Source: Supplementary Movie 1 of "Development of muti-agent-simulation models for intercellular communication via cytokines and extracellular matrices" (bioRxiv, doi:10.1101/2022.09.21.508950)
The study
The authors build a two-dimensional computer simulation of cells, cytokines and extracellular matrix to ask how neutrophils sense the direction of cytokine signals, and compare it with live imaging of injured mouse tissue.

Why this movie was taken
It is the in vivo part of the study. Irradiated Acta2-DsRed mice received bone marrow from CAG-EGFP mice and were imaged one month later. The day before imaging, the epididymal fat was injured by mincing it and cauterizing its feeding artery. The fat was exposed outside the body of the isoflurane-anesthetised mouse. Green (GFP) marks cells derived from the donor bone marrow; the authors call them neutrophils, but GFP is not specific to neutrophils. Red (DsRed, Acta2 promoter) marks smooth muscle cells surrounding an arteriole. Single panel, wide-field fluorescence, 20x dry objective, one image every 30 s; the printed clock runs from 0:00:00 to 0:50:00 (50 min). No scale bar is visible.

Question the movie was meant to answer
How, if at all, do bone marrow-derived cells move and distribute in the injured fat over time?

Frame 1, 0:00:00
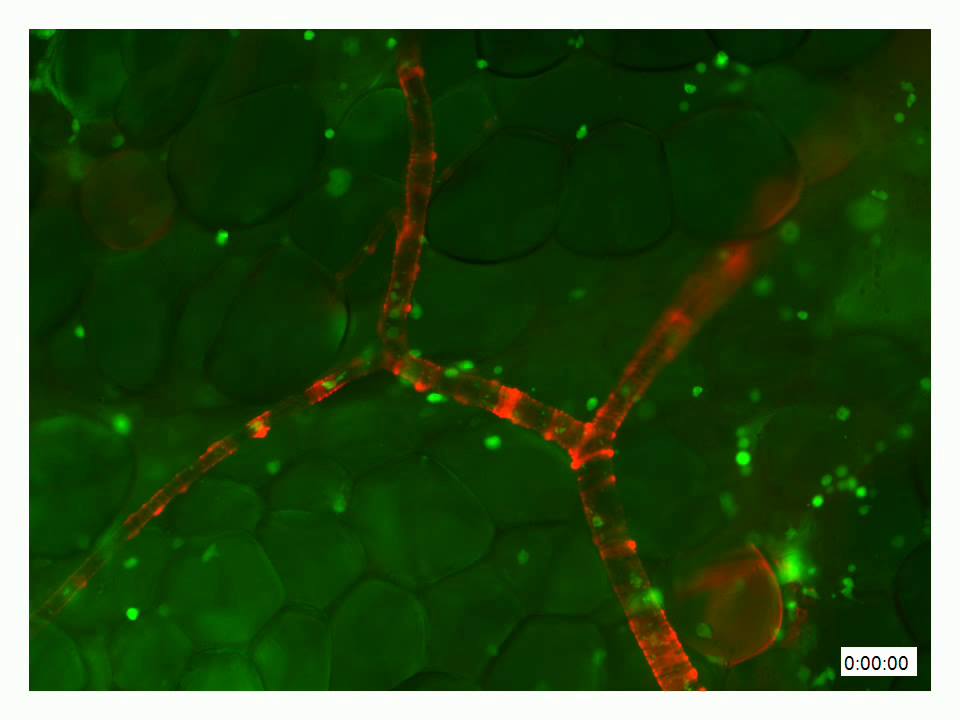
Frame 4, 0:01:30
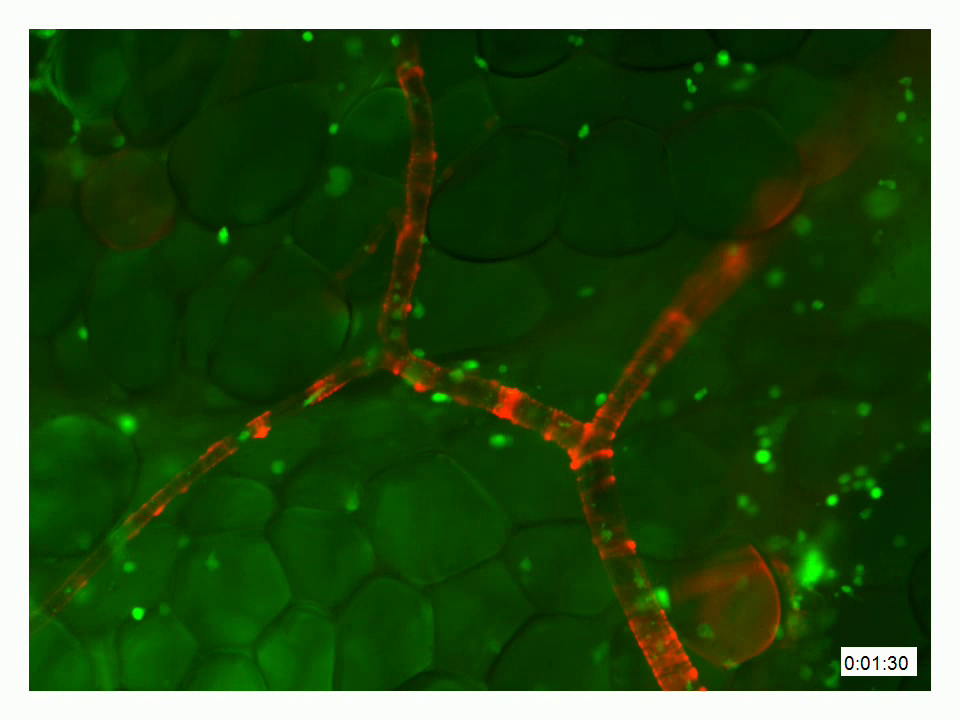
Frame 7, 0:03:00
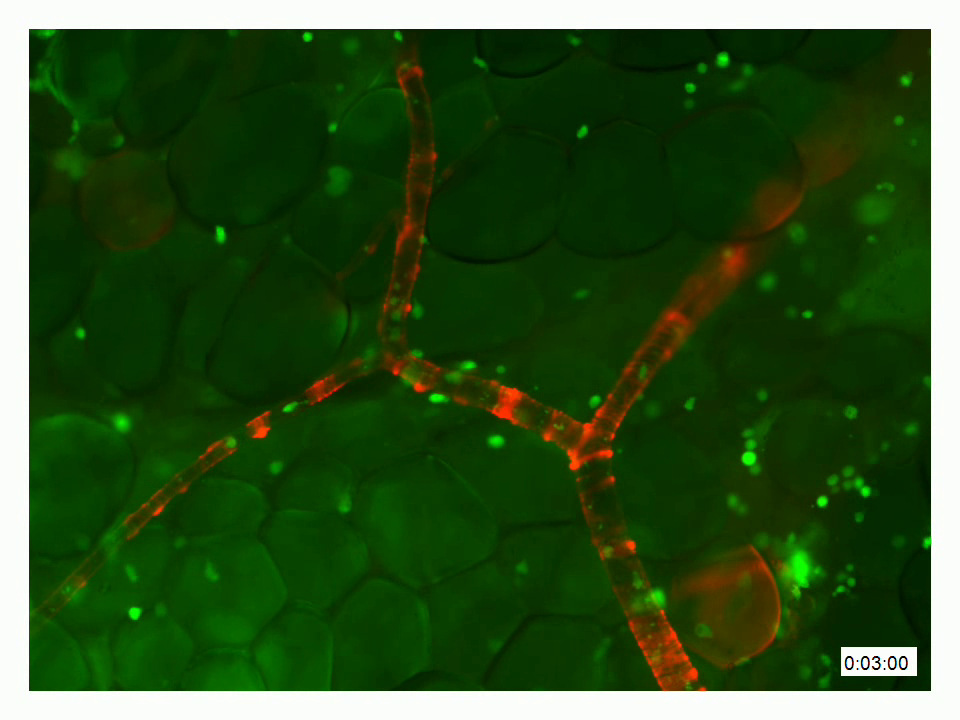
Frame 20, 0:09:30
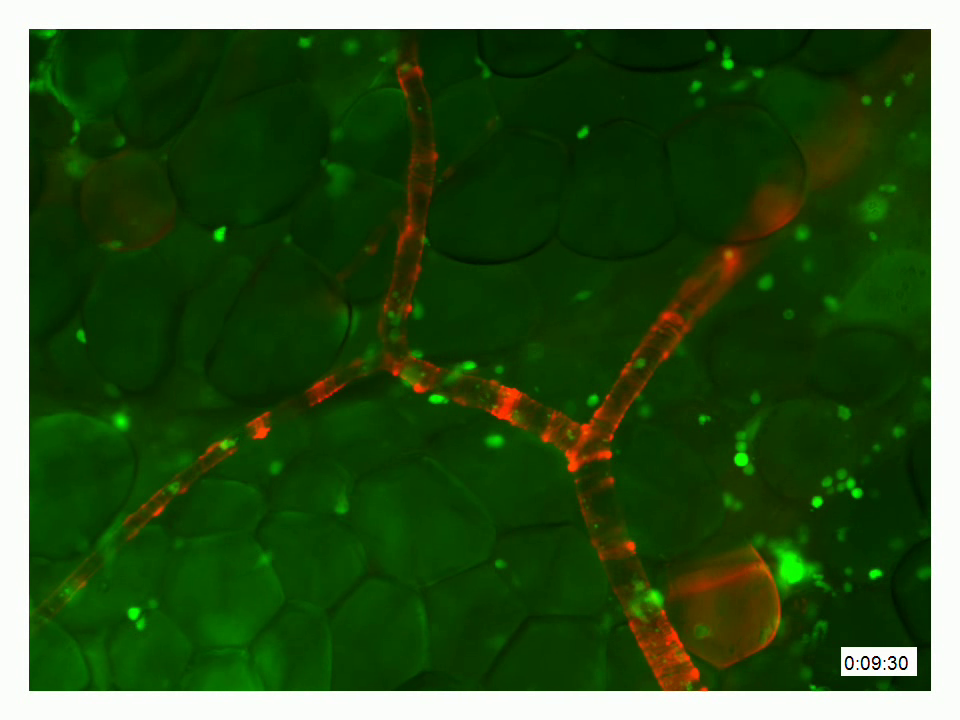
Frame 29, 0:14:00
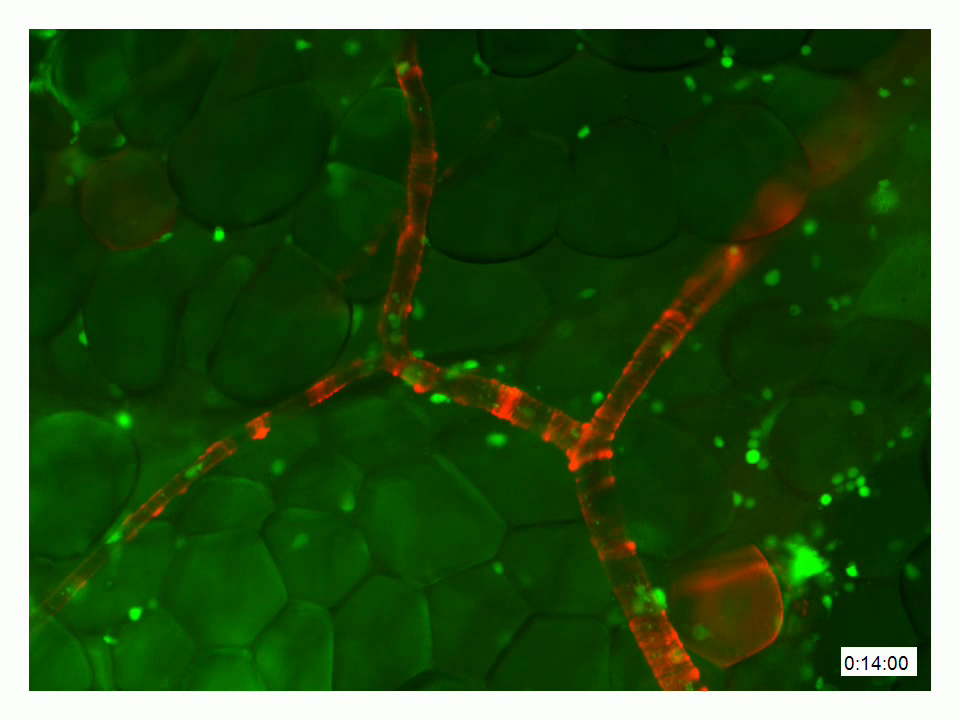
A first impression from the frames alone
A leukocyte cluster still gains cells one day after injury, with staggered arrivals and no clear departure. Seen: separate GFP cells reach the cluster by about frames 19, 34-39, 60, 73-75, 87-89 and 93-96, from several sides. The bright area grows while the neighbouring round group does not, and no cell is clearly seen leaving. Known: neutrophil swarms around small sterile injuries commonly gather and resolve over minutes to hours. Inference: at one day, ongoing gathering could mean a persistent source such as a dying adipocyte or cut vessel, waves of relay signalling, or a fresh trigger from exposing and illuminating the fat. The staggered arrivals look more like continual capture from a nearby pool than one synchronous burst. A departure hidden in the saturated, blurred cluster could be missed.

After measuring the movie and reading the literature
Cell clump grows; arrivals seen, no departures
In one movie of mouse fat injured the day before, a single clump of bone-marrow-derived cells grew over 50 minutes while 13 tracked cell paths led towards it and none led away at comparable speed.

What this movie cannot test comes first: there is one cluster in one animal, no depth, no neutrophil or death marker, and no unexposed or unlit fat. Cause and cell type are therefore inference throughout.

What is seen is one-sided traffic. Near the cluster beside the DsRed-rimmed adipocyte, 13 of 13 tracks moving at least 2 px/min go inward. Six of them end within 30 px of the centre and a seventh at 34 px; the rest are approaches. They represent an estimated 8-10 cells, coming from several sides at different times. The time-reversed movie gives 0 in and 10 out, so the tracker can see leaving cells. Across nine tracker settings the fast count is 7-15 in and 0 out; looser criteria admit up to two outward tracks against 13-29 inward. So few leave sideways, but it is not shown that none leave: exits in depth and death in the core would be missed. One bright arrival leaves a small body at the rim, so reaching the cluster is not always joining it.

The cluster also grows. From frames 21-40 to 81-101 its GFP rises by 23-28%, while the neighbouring round group, a single cell and a perivascular group fall by 3-5%. Before frame 40 the evidence is weak: the round group rose 12.0% when the cluster rose 14.6%, the first frames are out of focus, and the core is clipped. The tracked cells account for only about half of the added signal.

The reading as net, directed gathering is supported at about 0.8. The readings of why are not tested. Linear extrapolation puts the start 64-220 min before the first frame, which hints that the observed rate was not sustained since surgery, but it assumes steady growth without loss. A recent trigger, including exposing and lighting the fat, and a day-old focus with fluctuating growth are about equally likely. Continual capture cannot be told from relay waves with so few cells.

The source preprint already says that clumps were present one day after injury and that cells gather towards them at different speeds; its Figure 5 pictures this same cluster enlarging. Its Figures 3 and 4 are simulations. Swarms growing for over an hour are described in zebrafish wounds, and swarming in mouse colon at 6 h. What is left as new is small: the counted inward-only balance and the growth measured against neighbours, for this one cluster. The observation is real, and ordinary.

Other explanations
1. Focus or display change alone: cannot be excluded as the main cause of the brightening before frame 40 (string +12.0% against cluster +14.6%); does not explain the later divergence or the inward tracks. Whole explanation 0.07.
2. Tissue drift: stationary cells stay at fixed radius while others cross (plot). 0.01.
3. Exits hidden in depth, into a vessel or by death in the core: lateral exits at arrival-like speed would have been detected, others would not. Equal entry and exit 0.05; some hidden loss 0.4; untested.
4. Slow departures: looser criteria give at most 2 outward tracks against 25-29 inward at those settings. Not zero, so 'no cell leaves' is not claimed.
5. Fresh trigger from exposing, drying or lighting the fat: untested, about 0.45 as cause of the growth phase. A GFP-rimmed sphere beside the cluster (frames 86-101) could be a dying adipocyte or lipid drop; identity unknown.
6. Mainly macrophages forming a crown-like structure: 0.15; the amoeboid shapes argue against it, but there is no marker.
7. Random walk with trapping: most fast tracks have net/path 0.79-0.96. 0.05.

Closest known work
Nearest overall: the source preprint (opened): same cluster, gathering one day after injury already stated and pictured. Left as new: only the counts (13 of 13 fast tracks inward) and the growth measured against controls.
Nearest other paper: PMC8298094 (opened at passages), zebrafish tailfin: persistent swarms defined as growing by coordinated migration for at least 1 h, stable on average 2.17 h; transient swarms <1 h. Same kind of growth; differs in species, tissue and time (first 6 h).
PMC9038224 (opened, review): LTB4/CXCL2 relay, GRK2 self-limitation, cells leaving and re-routing in transient swarms, clustered cells still responsive to fresh damage.
PMC9802210 (opened at passages): mouse colon wounds sampled between 6 and 24 h, swarming imaged at 6 h; differs in organ and time.
PMC11189170 (opened at passages): mouse bone, 2-6 h; neutrophil volume rises at infected pins, stays constant at sterile ones.
PMC8179930 (opened at passages): laser-killed adipocytes, resident-macrophage crowns with little monocyte recruitment; bears on the dying-adipocyte idea.
PMC7372224 (opened, passages of little use): zebrafish swarms. PMC8648768: not opened.

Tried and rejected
Red-channel alignment: rejected for GFP because red and green shift relative to each other in some frames (59, 86). Small-box phase correlation: jumps; replaced by template matching. Bright area as a growth measure: rejected because of focus and clipping. Tracker bias: time reversal flips the result; nine settings keep 0 outward fast tracks, though inward number varies 7-15. Late sphere as source of the growth: masking it leaves most of the rise. Growth in frames 1-40: dropped as independent evidence because a control rose as much. Whether arrival means joining: after the bright arrival, a small two-lobed GFP body stays at the rim from about frame 38 to 51, so contact is not always incorporation. A direct report of swarms in day-old injured fat: nine searches, none found; titles and abstracts of open papers only.

